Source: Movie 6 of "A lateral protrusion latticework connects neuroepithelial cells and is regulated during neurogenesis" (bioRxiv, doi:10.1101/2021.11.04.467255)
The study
The authors label scattered cells in the chick embryo neural tube by electroporation, culture pieces of the living tissue, and film the apical endfeet (the cell ends facing the fluid-filled lumen) to describe their membrane protrusions, cytoskeleton and possible roles.

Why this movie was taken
It is part of the basic description of protrusions on endfeet, here the sub-apical lateral ones. Electroporation was at stage HH10-12 and imaging at HH17-18. No drug or mutant treatment is stated. The membrane marker pm-eGFP (green) labels the plasma membrane; labelling is mosaic, so unlabelled neighbouring cells are not visible. The view is en face, from the apical side. Single panel; each frame is a maximum intensity projection of deconvolved optical sections (usually 10, 0.5 µm apart). Images were taken every 5 s; the printed clock runs from 00:00 to 10:00 (min:s). No scale bar is visible in the frames supplied.

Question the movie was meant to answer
How do the sub-apical lateral protrusions of an endfoot behave over time, if they change at all?

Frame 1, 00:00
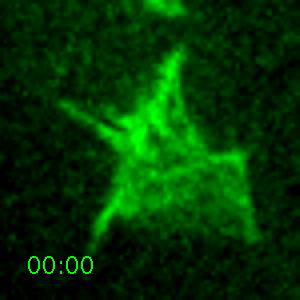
Each neuroepithelial cell of the embryonic spinal cord spans the wall of the neural tube and ends at the lumen in a small apical endfoot. Cadherin-based adherens junctions, backed by an actomyosin cable, ring the endfoot and hold it to its neighbours, giving it a polygonal outline. Just below that ring, the lateral membrane can push out between or along neighbouring cells. Such protrusions are usually built by actin, as filopodia or thin sheets, and could let a cell touch others beyond its immediate neighbours. The movie asks whether these sub-apical protrusions are stable or keep extending and retracting; it does not test what they do.

At the start, this endfoot already bears several protrusions. pm-eGFP outlines a broad body drawn out at its corners into at least four: one long and thin, one thicker and tapering, and two narrower ones on the opposite side. They probably follow the borders of unlabelled neighbours, which cannot be seen here. Membrane is densest at the base of the thick protrusion, perhaps from folds or overlapping protrusions, since the projection stacks apical and sub-apical membrane together. The fainter line crossing the body may be part of the apical border, with lateral membrane spreading beneath it. One frame cannot show which protrusions are growing.

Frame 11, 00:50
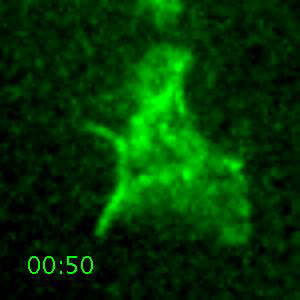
Within 50 s this endfoot remodels its lateral membrane, extending at one place while withdrawing at others, so the protrusions are dynamic. Beside the thick protrusion, the cell spreads a broad, faint sheet: pm-eGFP is hazy there at first, clearly fills the area by about 00:35, and reaches nearly to the protrusion's tip by 00:50. Speed and shape suggest branched actin pushing out a lamella, as in other cells, though actin is not labelled here.

Meanwhile the long thin protrusion shortens, mostly after 00:25, probably because actin disassembly or rearward flow outpaces growth at its tip. On the opposite side, one pointed protrusion becomes blunt and sheet-like, and membrane below the line crossing the body withdraws near the other narrow protrusion. That line and the side border persist as the sheets change, supporting, without proving, the idea that they mark a steadier junctional border above mobile sub-apical membrane.

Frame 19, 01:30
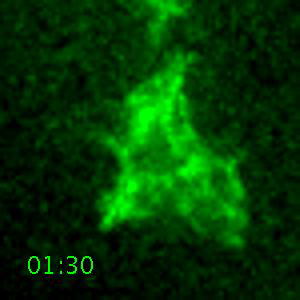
The endfoot now withdraws the sheet it had just built and spreads membrane on its opposite side, so this lamella lasts only about a minute. The sheet beside the thick protrusion is broadest at about 01:05, with a clear edge. It then folds back, mostly after 01:10, leaving a narrow tip and a sloping edge. pm-eGFP stays dense at its base, consistent with membrane folding there as actin disassembles or is pulled rearward, though neither is labelled.

On the opposite side, membrane refills the area below the crossing line, and the nearby narrow protrusion broadens and becomes ragged by 01:25. The long thin protrusion dwindles to a faint stub. The crossing line persists until about 01:25 but is patchy at 01:30, so its identity as a junctional border remains tentative.

From about 01:05, a second labelled cell extends a thin process toward the thick protrusion and the shrinking sheet. The gap between the cells is almost gone by 01:20, a faint strand of membrane bridges it at 01:25, and it begins to reopen by 01:30. The cells may thus touch for 5 to 10 s, although the projection could also superimpose processes at different depths. Either way, protrusions from both cells explore the same space.

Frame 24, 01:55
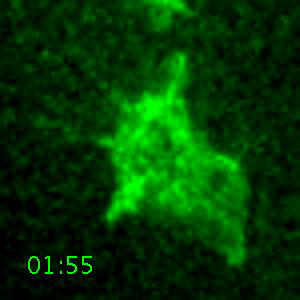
The endfoot keeps redistributing its lateral membrane, with neighbouring regions advancing and withdrawing independently, which points to local control of actin rather than whole-cell spreading. Opposite the thick protrusion, one corner lengthens steadily and fills with a smooth-edged sheet, while the ragged corner beside it narrows to a point and shortens slightly. The thick protrusion loses the rest of its flanking sheet and becomes a slender finger, its tip almost stationary. A core of bundled actin could hold the finger while the branched network around it collapses, though actin is not labelled.

From about 01:45, membrane spreads along the side between that finger and the thin stub, engulfing the stub's base. The second cell's process retracts from about 01:35 and reopens a clear gap, so any touch at 01:25 was brief and formed no lasting contact.

pm-eGFP also fills the paler centre in patches, and the crossing line is lost among them after about 01:40. This weakens the earlier reading of a steady junctional border, although overlapping membrane in the projection could hide one.

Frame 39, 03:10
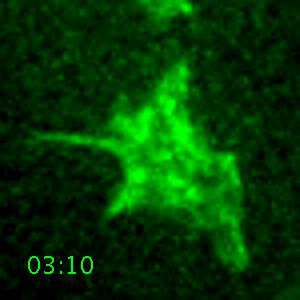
The endfoot now re-extends the long thin protrusion it had withdrawn, so these sites can be reused. From a stub at 02:00, the protrusion reaches far out by 02:10, is shorter at 02:20, and is longest at about 02:45, then stays nearly full length. Its slender shape suggests a filopodium of bundled actin. Nothing rises clearly above background beyond the stub until 02:05, so most of its visible reach returns within about 10 s. That is fast growth, or an existing arm moving back into the imaged depth; a projection cannot separate the two.

Around it, the endfoot pulls in the membrane that had engulfed the stub's base, leaving a concave edge. Opposite, the smooth sheet narrows to a point by 02:45, then its end widens into a blunt finger by 03:10. The thick protrusion stays slender until about 02:30, then broadens irregularly and shortens slightly. Sheets thus collapse and re-form around longer-lived corners, perhaps held by adhesion or bundled actin, though neither is labelled. The second cell stays back, with no visible contact.

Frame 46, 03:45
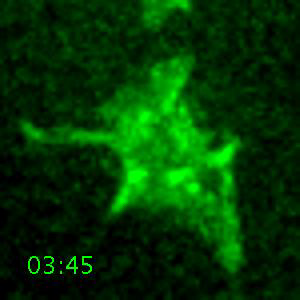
The endfoot now builds a new short spike at a corner that had carried little protrusion, while its longer arms stay extended. The side corner, between the thick protrusion and the blunt finger, sharpens from about 03:20. It is a dense, outward-pointing spike by 03:35 and persists to 03:45. The pm-eGFP brightening there probably reflects folded or stacked membrane, perhaps around bundled actin. Beside it, membrane thins to a darker patch bounded by brighter strands, suggesting that the sheet opens or leaves the imaged depth while its ribs remain.

The long thin protrusion holds its length, but from about 03:20 becomes uneven, and its end is bent by 03:30. It could be bending around an unlabelled neighbour or losing stiffness. A faint sheet spreads between it and the thick protrusion, whose tip also widens by 03:45, while the blunt finger tapers with little loss of length. Sheets thus keep turning over around longer-lived arms. The second cell pushes slightly closer from about 03:30, again without visible contact.

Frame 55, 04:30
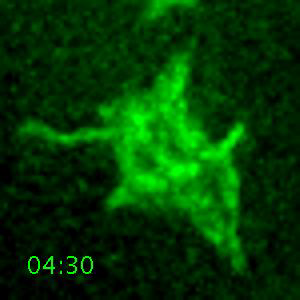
The endfoot now turns the new side spike into a slender, finger-like protrusion. At 03:45 the spike is a dense wedge. It narrows from about 04:00 and reaches farther out by 04:30, as if the folded membrane were drawn out along a growing core, probably bundled actin. A sheet-like corner can thus become a filopodium-like arm in under a minute.

Elsewhere, sheets collapse onto existing arms. The widened end of the thick protrusion folds into a finger by about 04:00, its tip barely moving. The blunt finger opposite tapers, leaving two membrane strands with thinner membrane between them. The ragged corner shortens by about 04:15, then partly re-extends and broadens. The sheet near the long thin protrusion breaks into a small point by 04:30.

The long thin protrusion keeps its reach but becomes wavy, which favours a flexible or deflected arm over one retracting. Patches of pm-eGFP intermittently line up across the body, so a junctional border there remains possible but unproven. No contact with the second cell is visible.

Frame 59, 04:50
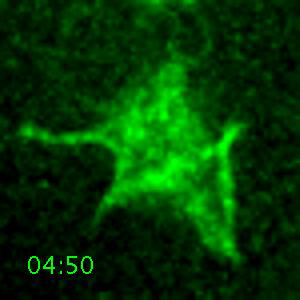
The endfoot now draws its ragged corner out into a thin protrusion again. This corner carried a narrow finger at the start of the movie, so fingers, like the long arm, can return at a used site. The corner stays short and blunt until 04:40, narrows by 04:45, then reaches out as a faint, pointed finger by 04:50. Most of the growth thus takes only about 10 s, fast enough to suggest filopodium-like actin assembly, although actin is not labelled and an existing finger could have moved into the imaged depth.

Elsewhere, the dense core of the thick protrusion shortens and becomes blunt, while a faint wisp of membrane still lies beyond it, so it thins more than it withdraws. The sheet below the side spike opens again from about 04:40, leaving the cell's side border as a narrow strand between the spike and the opposite finger, whose tip pulls back slightly. The spike and long thin protrusion keep their reach; the long arm straightens, again fitting flexibility rather than retraction.

Separate pm-eGFP patches merge into an oblique band across the body by 04:50, keeping a junctional border possible. The second cell's process withdraws.

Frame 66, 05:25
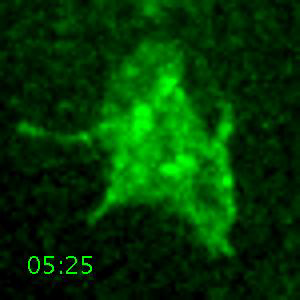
The endfoot now rebuilds a broad sheet beside the thick protrusion, where it had spread and lost one in the first 90 s, so sheet sites can be reused too. pm-eGFP is faint there at 05:00, and the sheet widens steadily to reach beyond the old tip by 05:25. A brighter rib along its edge, clearest at 05:15-05:20, shortens to a dense spot near the base. Branched actin probably spreads the sheet as the older finger's core withdraws or is remodelled, but actin is not labelled.

The side spike swings toward the thick protrusion while staying attached, suggesting a pivoting base or deflection by an unseen neighbour. The ragged corner's new finger shortens by about 05:00, then re-extends at 05:20. The long arm keeps its reach but fades at its base, probably from thinning or leaving the imaged depth.

The oblique band breaks into compact pm-eGFP patches, weakening the junctional reading and favouring transient folds or internal membrane.

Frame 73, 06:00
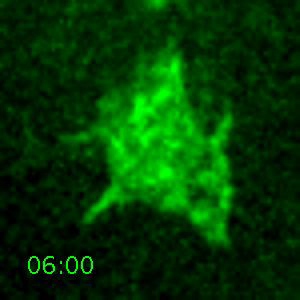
The endfoot now loses most of the reach of its long arm while the ragged corner's finger grows sturdier, so even a protrusion that kept its reach for about three minutes is temporary. The arm is continuous again at 05:30, supporting thinning or defocus for its earlier faded base. It then kinks near its middle at 05:35, and by 05:40 only a faint stub remains. Losing so much within about 5 s fits the outer part buckling out of the imaged depth or thinning at least as well as steady retraction. The stub sharpens and regrows a little by 06:00.

The rebuilt sheet peaks at about 05:30-05:35, then recedes while pm-eGFP concentrates along its side edge, leaving a narrow finger with a faint flank. Branched actin probably collapses as a bundled core re-forms, though neither is labelled. At 05:30 a faint haze spans the gap from this sheet to the second cell. It lasts only one frame, so it hints at a near approach but does not show contact, and the gap is open again from 05:35.

Near the side spike, which persists, the membrane window opens widest at about 05:40 and partly refills by 06:00, its outer strand intact.

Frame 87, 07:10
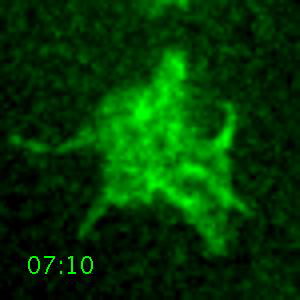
The endfoot now spreads a third sheet between the thick protrusion and the long arm, while new and old fingers grow elsewhere. That border is first a sloping edge marked by dense pm-eGFP; from about 06:35 a faint veil bulges beyond it, fills out by 06:45, and draws back from the protrusion's tip into a rounded lobe by 07:10. Repeated spreading here suggests that branched-actin assembly is switched on locally again and again, though actin is not labelled.

The long arm partly regrows by 06:10, fades at 06:35, then regains its long reach by 07:00-07:10, wavy and uneven. Its recovery supports reuse of the site, though part of the arm may simply have returned to the imaged depth.

A small point on the outer strand below the side spike appears by about 06:20-06:25 and reaches out thinly at 06:40. It is blunter again at 06:45-06:55, then lengthens into a slender finger by 07:10, so fingers can also start between established corners, and after a false start. The ragged corner's finger shortens until about 06:35, then re-extends, curved at first. The side spike persists, its tip now hooked. No contact with the second cell is visible.

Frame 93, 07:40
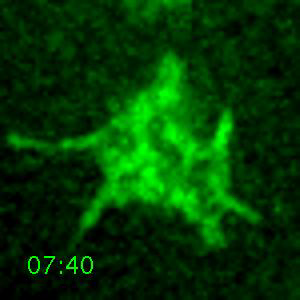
The endfoot now takes down its third sheet while its slender arms persist, the same exchange of sheet for finger seen earlier. The lobe between the thick protrusion and the long arm becomes ragged by about 07:20, shrinks mostly after that, and by 07:35 is only a sloping edge running into the long arm. It lasted about a minute, much like the first sheet, which hints at a characteristic lifetime for branched-actin bursts, though actin is not labelled and few sheets have been seen.

The long arm keeps its reach, looks faint at 07:25, then becomes straighter and more continuous by 07:40. The finger below the side spike lengthens slightly and thickens, while the membrane joining it to the blunt finger draws back, leaving a cleft that separates them. The spike's hooked tip straightens, again fitting a flexible or deflected arm. The ragged corner's finger gains a faint, thin tip.

Across the body, pm-eGFP patches rearrange every few seconds, favouring transient folds over a fixed junctional border. The second cell stays apart.

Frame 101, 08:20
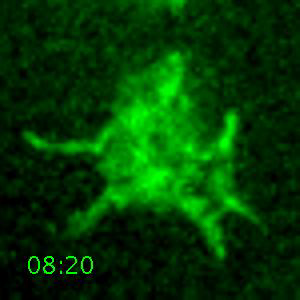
The endfoot now starts another sheet on the border between the thick protrusion and the long arm, less than half a minute after the last one there collapsed. A faint shoulder of pm-eGFP appears by about 08:00 and by 08:20 is a veil reaching nearly to the protrusion's tip. Such quick reuse suggests the border stays primed for branched-actin assembly, though actin is not labelled.

Sheet and finger exchange in opposite directions elsewhere. The ragged corner's finger loses its thin tip and broadens from about 08:05, while the blunt finger narrows and lengthens to a point by 08:20. The finger below the side spike persists, now curved, with a faint tip. The long arm loses some reach and bends at both its base and tip, again as a flexible arm would.

A curved strand between spike and body appears by about 08:10, sharpens at 08:15 above thinner membrane, and looks beaded at 08:20. It could be a fold, or a concave edge of the endfoot facing an unlabelled neighbour. The second cell edges closer, without visible contact.

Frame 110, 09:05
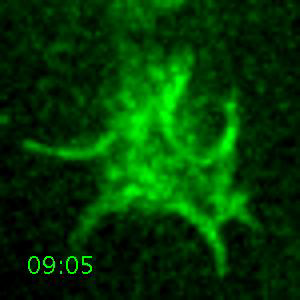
The endfoot now draws its edges into smooth arcs between arms, as if its membrane were fitted around rounded, unlabelled neighbours; in another endfoot filmed in this study, arms do curve around a round cell. The curved strand between the side spike and the body recurs by 08:30-08:40, blurs at 08:50, then sharpens into a continuous arc by 08:55-09:05, which favours an edge of the endfoot over a chance fold. Faint membrane beyond the arc could be a thin sub-apical sheet, and a tensioned actomyosin border could hold the curve, but neither junctions nor actin are labelled.

The fourth sheet widens past the thick protrusion as a faint, patchy haze by 09:05. From about 08:25 to 08:55 its free corner also carries a very thin, straight filament, faint but recurring, roughly half as long as the long arm. This is probably a filopodium growing from the sheet's edge, so a sheet may carry a finger rather than only alternate with one. The second cell's signal also spreads closer, making the gap hazy, so contact is possible but not shown.

Opposite, the blunt finger becomes a long curved arm, and the ragged corner's finger narrows by 08:30, then bends and fades toward its tip. The side spike gains a thin tip by 09:05, while the finger below it shortens into a stubby, forked end. The long arm keeps its reach.

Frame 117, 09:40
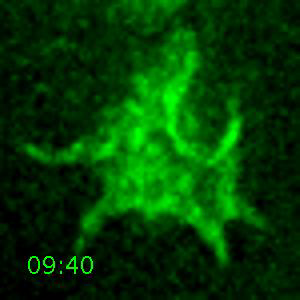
The endfoot now takes down its fourth sheet while its thick protrusion reaches out again, another sheet-for-finger exchange. The haze draws in to a ragged edge with a pointed corner by 09:20, which shrinks to a small bump by 09:40. From about 09:20 the thick protrusion lengthens toward the second cell, first as a thin tip at 09:25 and then as a broader end by 09:40. This fits branched actin collapsing as a bundled core extends, though actin is not labelled. The gap between the cells narrows to very little at 09:35-09:40 but is not clearly bridged.

The arc between the thick protrusion and the side spike persists almost throughout. A second pm-eGFP strand across the body is a short rod at 09:20, a long curve at 09:30 and broken by 09:35. Together they briefly outline a rounded area that could be the apical border, but the strand's brief appearance fits a fold equally well.

The forked finger below the spike resolves into one point, the curved arm opposite straightens and shortens slightly, and the long arm keeps its reach but becomes beaded.

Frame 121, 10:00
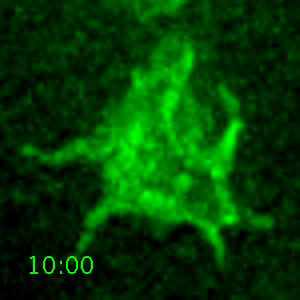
The endfoot ends the movie still remodelling, swapping its smooth arc for a spreading sheet. The arc between the thick protrusion and the side spike is continuous at 09:45, breaks from 09:50, and by 10:00 faint pm-eGFP fills part of the hollow beyond it. The arc was thus a recurring but temporary edge, which weakens a stable junctional cable there. The thick protrusion comes closest to the second cell's haze at 09:45, when signal nearly joins them in one frame. It then shortens slightly and widens into a rounded tip with a dense rib along one side, leaving a narrow gap, so any touch was momentary. On its other flank, a low veil begins to refill the often-reused border in the last frame.

The side spike's thin tip bends toward the thick protrusion, and the finger below swings outward, again as flexible or deflected arms would. The long arm fades at its tip at 09:55 but regains its reach.

Over ten minutes, these sub-apical protrusions prove highly dynamic: sheets last roughly one to one and a half minutes, while fingers often last longer at reused sites. Local actin turnover is the likely driver, though not labelled; their function remains untested.

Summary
Each neuroepithelial cell of the neural tube holds its apical endfoot in place with an adherens-junction ring backed by an acto-myosin cable (PMC5653239), and the lateral membrane below that ring can protrude among neighbours. Over ten minutes this endfoot kept about the same overall body while remodelling its edges through two forms, broad sheets and slender fingers. Sheets spread repeatedly beside the thick protrusion, broadest at about 01:05, 05:30, 06:50 and 09:10, with a weaker one near 04:00. Each strong sheet collapsed within roughly one to one and a half minutes, the last more slowly, and a low veil was forming there again at 10:00. Fingers were often longer-lived: the long arm shrank to a stub by 01:35-02:00, re-extended by 02:45, lost most of its visible reach at 05:40 and recovered by 07:10. Corners also changed form, as a side spike lengthened between 03:35 and 04:30 and another finger grew below it from about 06:25, with a setback before 07:00. Sheets and fingers were not strict alternatives: a very thin filament stood on the fourth sheet's corner at 08:25-08:55. Neighbouring regions advanced and withdrew independently, so control is probably local, through branched actin in sheets and bundled actin in fingers. Actin was not labelled here, but in another endfoot filmed in this study an F-actin marker enters both sheet-like and slender protrusions.

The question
The movie clearly answers the question for this endfoot: its sub-apical lateral protrusions are highly dynamic, extending, retracting, bending and changing between sheet and finger within seconds to minutes. The frames at 00:00, 03:10, 05:25, 07:40 and 10:00 each show a different set of protrusions around a persistent body; 05:25 shows a broad sheet where 07:40 shows a sloping edge. Quantitative behaviour is answered only partly, because this is one cell without a scale bar, and projections can confuse retraction with movement out of the imaged depth, as at 05:35-05:40. The movie does not test mechanism or function. Signal from the second cell met this endfoot's at 01:25, and more faintly at 05:30 and 09:45, each time for about one frame, so brief contact is possible but unproven in a projection.

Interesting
1. Sheets reappeared on one flank at irregular intervals: their peaks were separated by about 1.5 to 3 minutes, with almost no sheet there from 02:10 to 03:10. This fits an excitable, partly random Rac-actin circuit better than a clock; in migrating cells, coupled Rac and Rho activity drives repeated protrusion and retraction (PMC7380942). Confidence in reuse is high, but in a cause low. Longer recordings with actin and Rac reporters, plus Arp2/3 inhibition, would test it.

2. Arms bent, kinked and regrew from the same corners, notably the long arm. Tricellular junctions or lasting actin bundles could anchor these sites. Bending may come from unlabelled neighbours or from within, since filopodia in other cells twist and buckle through their own actin cores (PMC8960877). Confidence in reuse is moderate to high, but in anchoring low. Junction and actin markers, with neighbours labelled in another colour and full-depth volumes, would separate these and expose movement in depth.

3. The two labelled cells approached each other several times, most closely when the second cell's thin process met the thick protrusion and its sheet at 01:25, then separated within about 10 s. This could be mutual probing or chance overlap; confidence is low. In mouse spinal cord, progenitor protrusions can reach beyond immediate neighbours, last a median of about 4 minutes and carry the Notch ligand DLL1 (PMC11789279), so even brief touches could matter. Labelling the cells differently, comparing protrusion direction with randomised pairs, and split-GFP to detect contact would test it.

